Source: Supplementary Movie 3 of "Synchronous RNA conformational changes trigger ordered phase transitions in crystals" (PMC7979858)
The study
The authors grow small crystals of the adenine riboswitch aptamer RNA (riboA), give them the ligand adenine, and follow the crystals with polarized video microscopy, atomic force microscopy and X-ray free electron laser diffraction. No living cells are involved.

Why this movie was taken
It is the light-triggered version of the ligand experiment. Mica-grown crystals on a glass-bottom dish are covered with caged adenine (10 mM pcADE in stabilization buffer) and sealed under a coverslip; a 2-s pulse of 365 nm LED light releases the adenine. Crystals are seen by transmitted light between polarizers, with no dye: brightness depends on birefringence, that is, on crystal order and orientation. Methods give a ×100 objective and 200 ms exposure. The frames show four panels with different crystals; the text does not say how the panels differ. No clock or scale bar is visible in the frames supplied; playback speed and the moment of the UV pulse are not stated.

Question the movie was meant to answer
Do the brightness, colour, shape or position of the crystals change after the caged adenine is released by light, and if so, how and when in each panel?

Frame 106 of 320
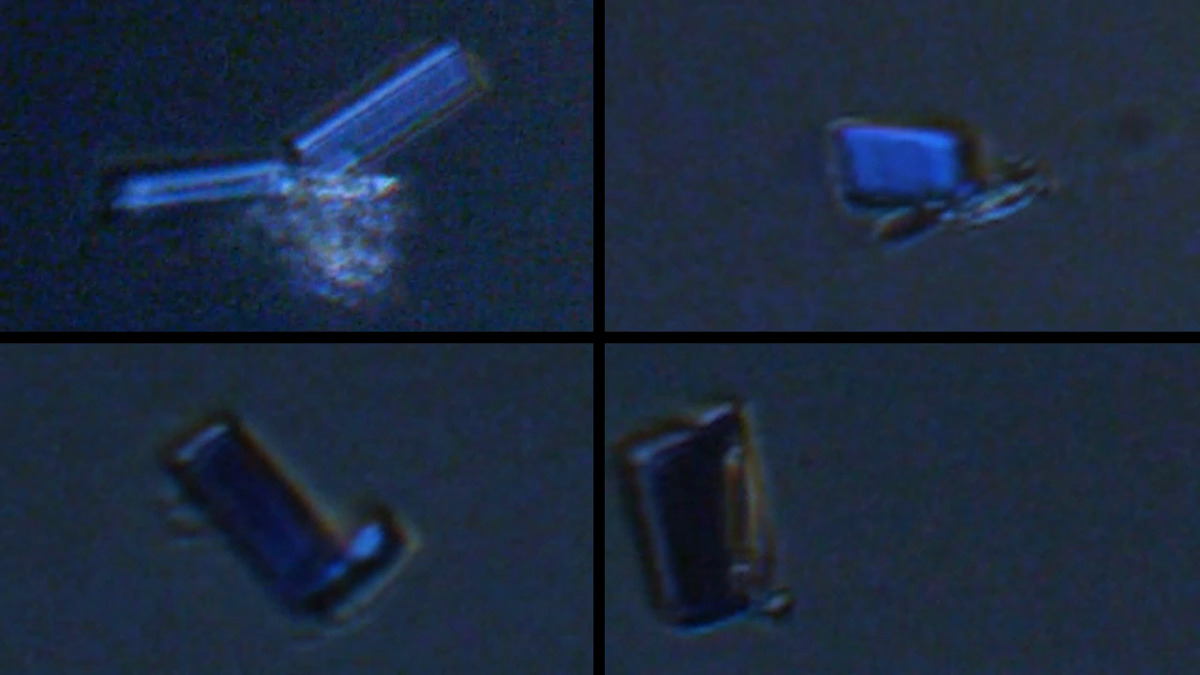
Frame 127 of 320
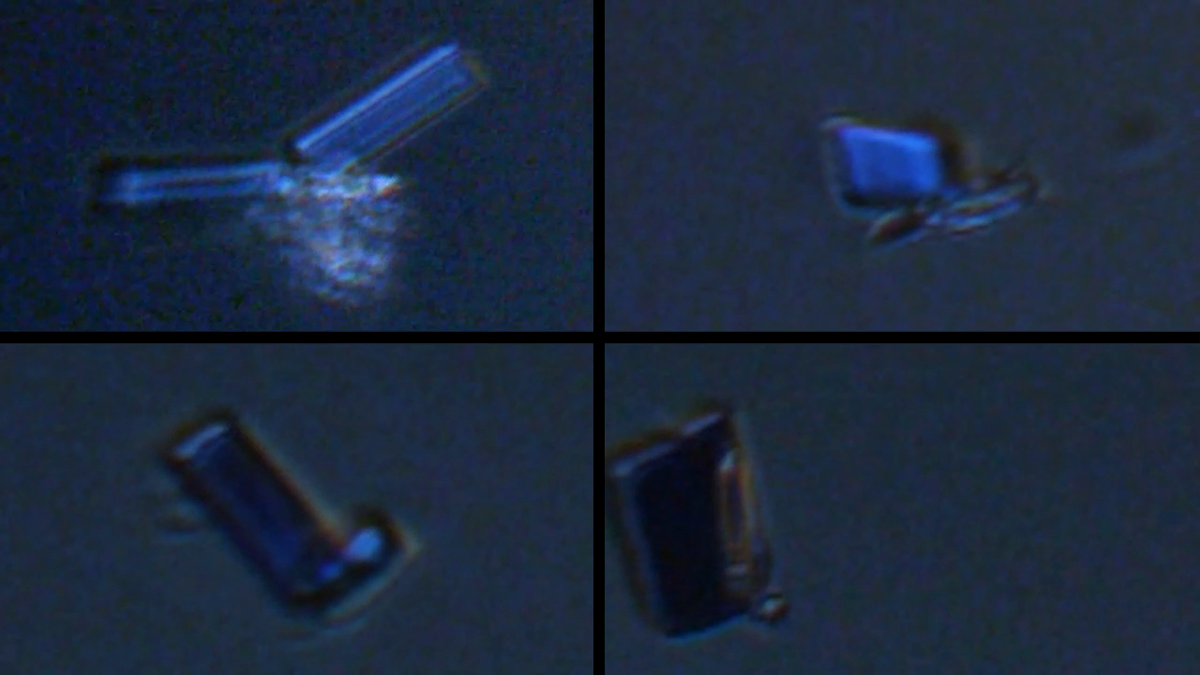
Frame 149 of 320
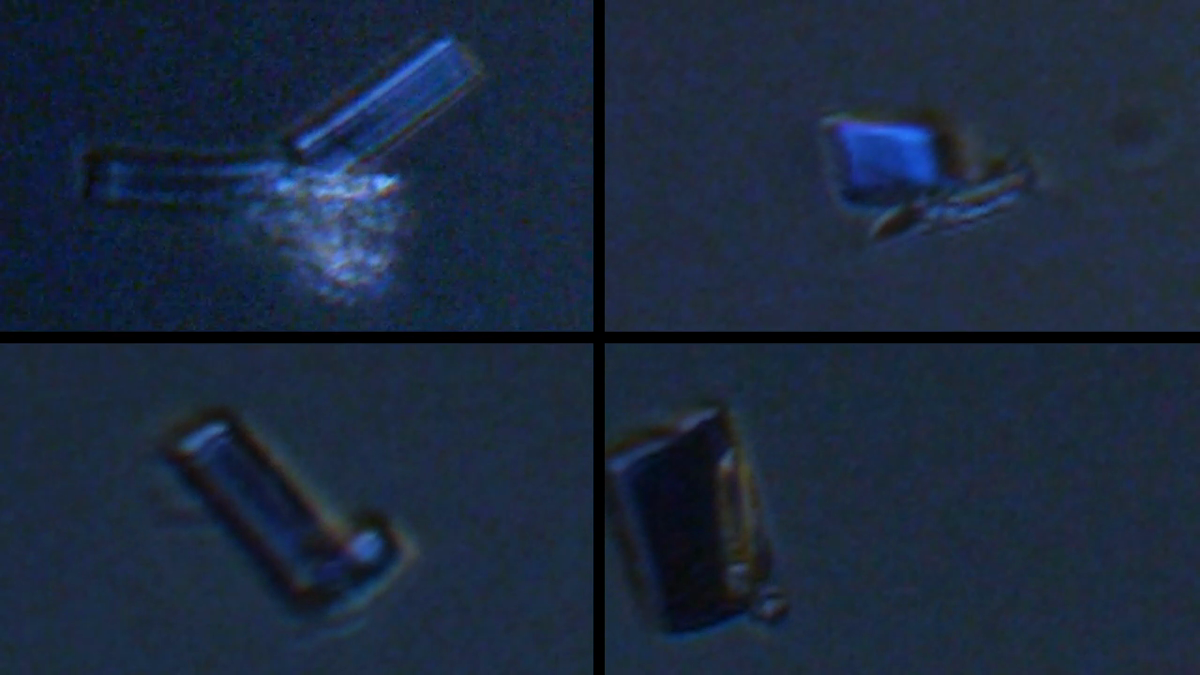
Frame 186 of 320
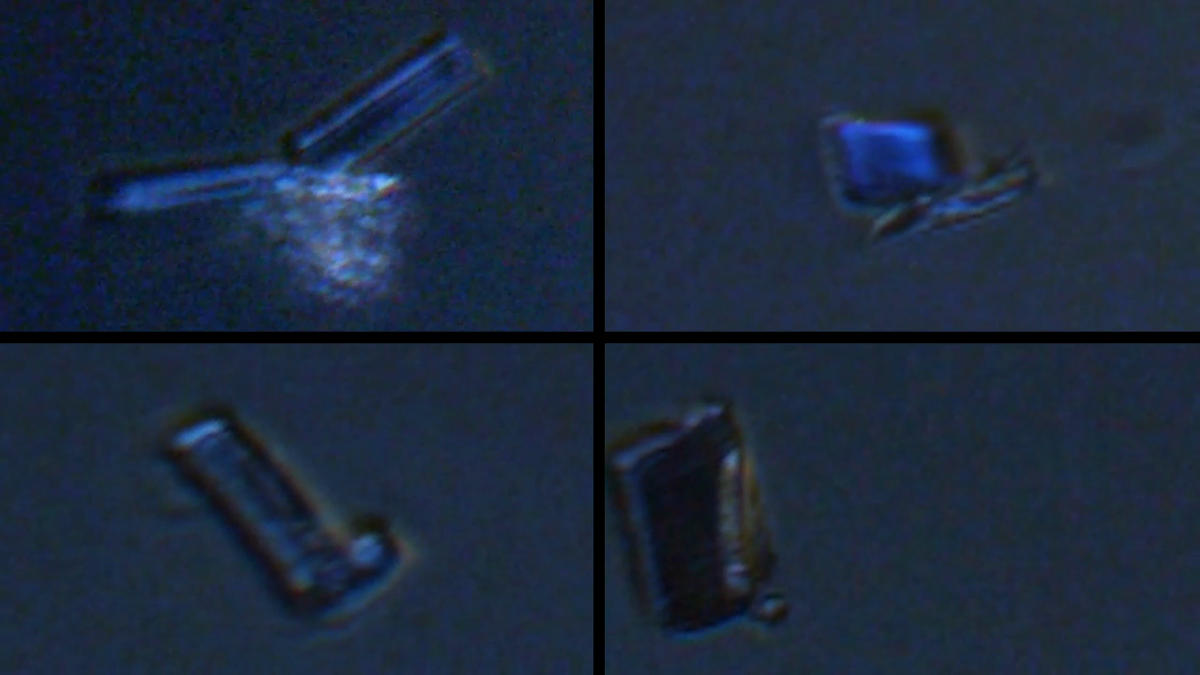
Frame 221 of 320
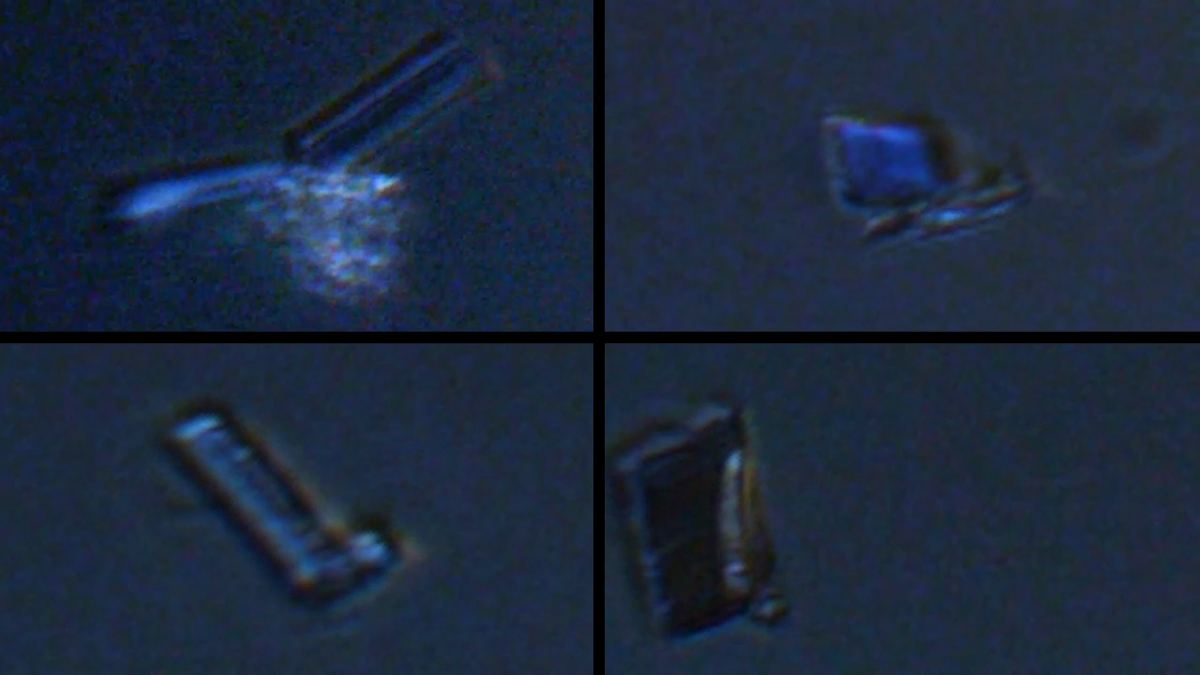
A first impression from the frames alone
The level rod lengthens, turns to near level and goes dark, then swings back past its starting angle and brightens again. Seen: after a long quiet lag the rod extends, broadens and swings to level while its interior goes almost black (about 128-149). It then swings back past its original tilt, shortens and rebrightens from the free end (about 165-192). The outline survives, so the rod did not dissolve and regrow. Established: the riboA lattice passes through an intermediate cell on adenine binding. Inference: a cell that first lengthens and then shortens along the rod would give this overshoot. Brightness follows angle, so passage through extinction probably explains part or most of the dark spell. A reversal in both length and angle is not expected from a simple one-step switch.

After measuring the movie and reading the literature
RNA crystal rod swings out, then back past start
After light releases its ligand, one rod-shaped RNA crystal swings about seven degrees one way while its visible length grows about 8% and it goes dark, then swings back past its starting angle, bends and brightens again, so its shape change reverses direction; the cause is not tested.

When caged adenine is released, one rod of the two-rod group waits, swings out, goes dark, then swings back beyond where it began. This is real, in 1 of the 5 crystals in the movie. Its top edge moves from 6.1 to -0.8 and then to 10.6 degrees, against a scatter of 0.3. The second rod stays in place and background is steady, so drift is excluded. Projected length rises 8% (188 to 204 pixels), falls to about 193 and ends near 199; extension is secure, shortening partial and less so. Reported broadening fails, and rebrightening begins at both ends, not only the free one.

Why does it go dark? Between polarizers a birefringent rod disappears when aligned with a polarizer, and the minimum comes when the rod is nearly level. But rotation is not everything. At the same angle the rod is about half as bright returning as leaving (at 5 degrees, 22 against 49 counts). A simple extinction law leaves the optical factor at 0.37-0.55 of its start for any extinction angle assumed from -1 to -8 degrees. The paper's plate loses about half, and the second rod dims strongly without turning. The loop test the first reader asked for thus answers: both.

Is the reversal general? Only weakly. Two of the other four crystals show a partial reversal of an edge: lower-right moves 38 pixels and returns about 10; lower-left is seen only in a kymograph. In Movie 1 plate width shrinks 2.7% and recovers, opposite in sign, while height simply grows. None repeats the whole pattern.

The cause is untested. The rod is not indexed, no diffraction was taken from it, and there is no tilt measurement or UV-only control. A published cell angle goes 90, 99.3, 90 degrees through apo, intermediate and bound forms, similar in size to the swing. Against this, length and angle do not reverse together, no tabulated axis lengthens then shortens as the first reader proposed, and the final lattice step took hours at lower ligand. Uneven conversion must contribute, because the rod bends and ends curled; out-of-plane tilt could explain the length change.

The source paper shows the movie but measures none of this; its caged-adenine curve is one crystal. The nearest paper opened, PMC8256710, reports strain, crystal motion, healing fractures and gradual brightness recovery, but no reversal of shape. Small-molecule crystals are known to bend and shear at phase transitions (openings only). What remains new is one measured overshoot: a new case of a known kind.

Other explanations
1. Rotation through extinction only: fails as the whole account (twofold loop; second rod dims without turning), but probably makes most of the dark dip. 0.05 as sole cause. Caveat: the loop uses edge angle; the optic axis could shift inside the rod.
2. Uneven transition front bending the rod like a two-layer strip, then unbending as the rest converts. For: changing curvature and final curl; fronts start at edges or defects in a sister paper. Against: does not by itself give +8%. 0.4 as main cause of the swing, compatible with the best account.
3. Out-of-plane tilt, the rod settling flat and lifting again. +8% projected length needs about 22 deg tilt to flat. For: the end looks more square when longest. Against: outline stays about equally clear. Not excluded; 0.2.
4. Pull from the aggregate or second rod at the joint: they hardly move. 0.1.
5. Direct UV or heating effect: no UV-only control; the long delay after the flash argues against. 0.05.
6. Drift, focus, exposure or splicing: not supported. 0.02.

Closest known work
PMC8256710 (opened), nearest: same crystals; birefringence waves from one edge, expansion and strain before the switch, crystal motion, fractures that anneal, birefringence that gradually rises again. Left as new: measured reversal of angle, with partial reversal of projected length, in one rod, and the loop of brightness against angle.
PMC9424638 (passages read): same caged-adenine method on eight crystals; motion suppressed with poly-lysine; no shape analysis in passages read.
PMC8248999 (passages read): size dependence, cracks, motion; no reversal in passages read.
PMC8202036: not in the open collection, so it could contain this.
PMC5803265, PMC6783412, PMC6700106, PMC4667628, PMC5903420 (search openings only, not opened): small-molecule crystals bend, shear or expand (including 6-7%) at phase transitions or under light, often reversibly.

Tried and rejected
Unsmoothed fringe fitting was too noisy, replaced by path tracking. Automatic end position jumped (sd 11 px), replaced by block averages. End-face obliqueness numbers were discarded because some edge searches failed (baseline gave -62 and -73 deg). Brightness against local slope along the curled rod is only qualitative: steeper free end is brighter, but slope noise and edge effects prevent a fit. Lower-left width and upper-right values not used because edge detection switched features. Seconds not assigned: no clock, and early frames are duplicated. The first reader's broadening and free-end-first rebrightening did not hold.

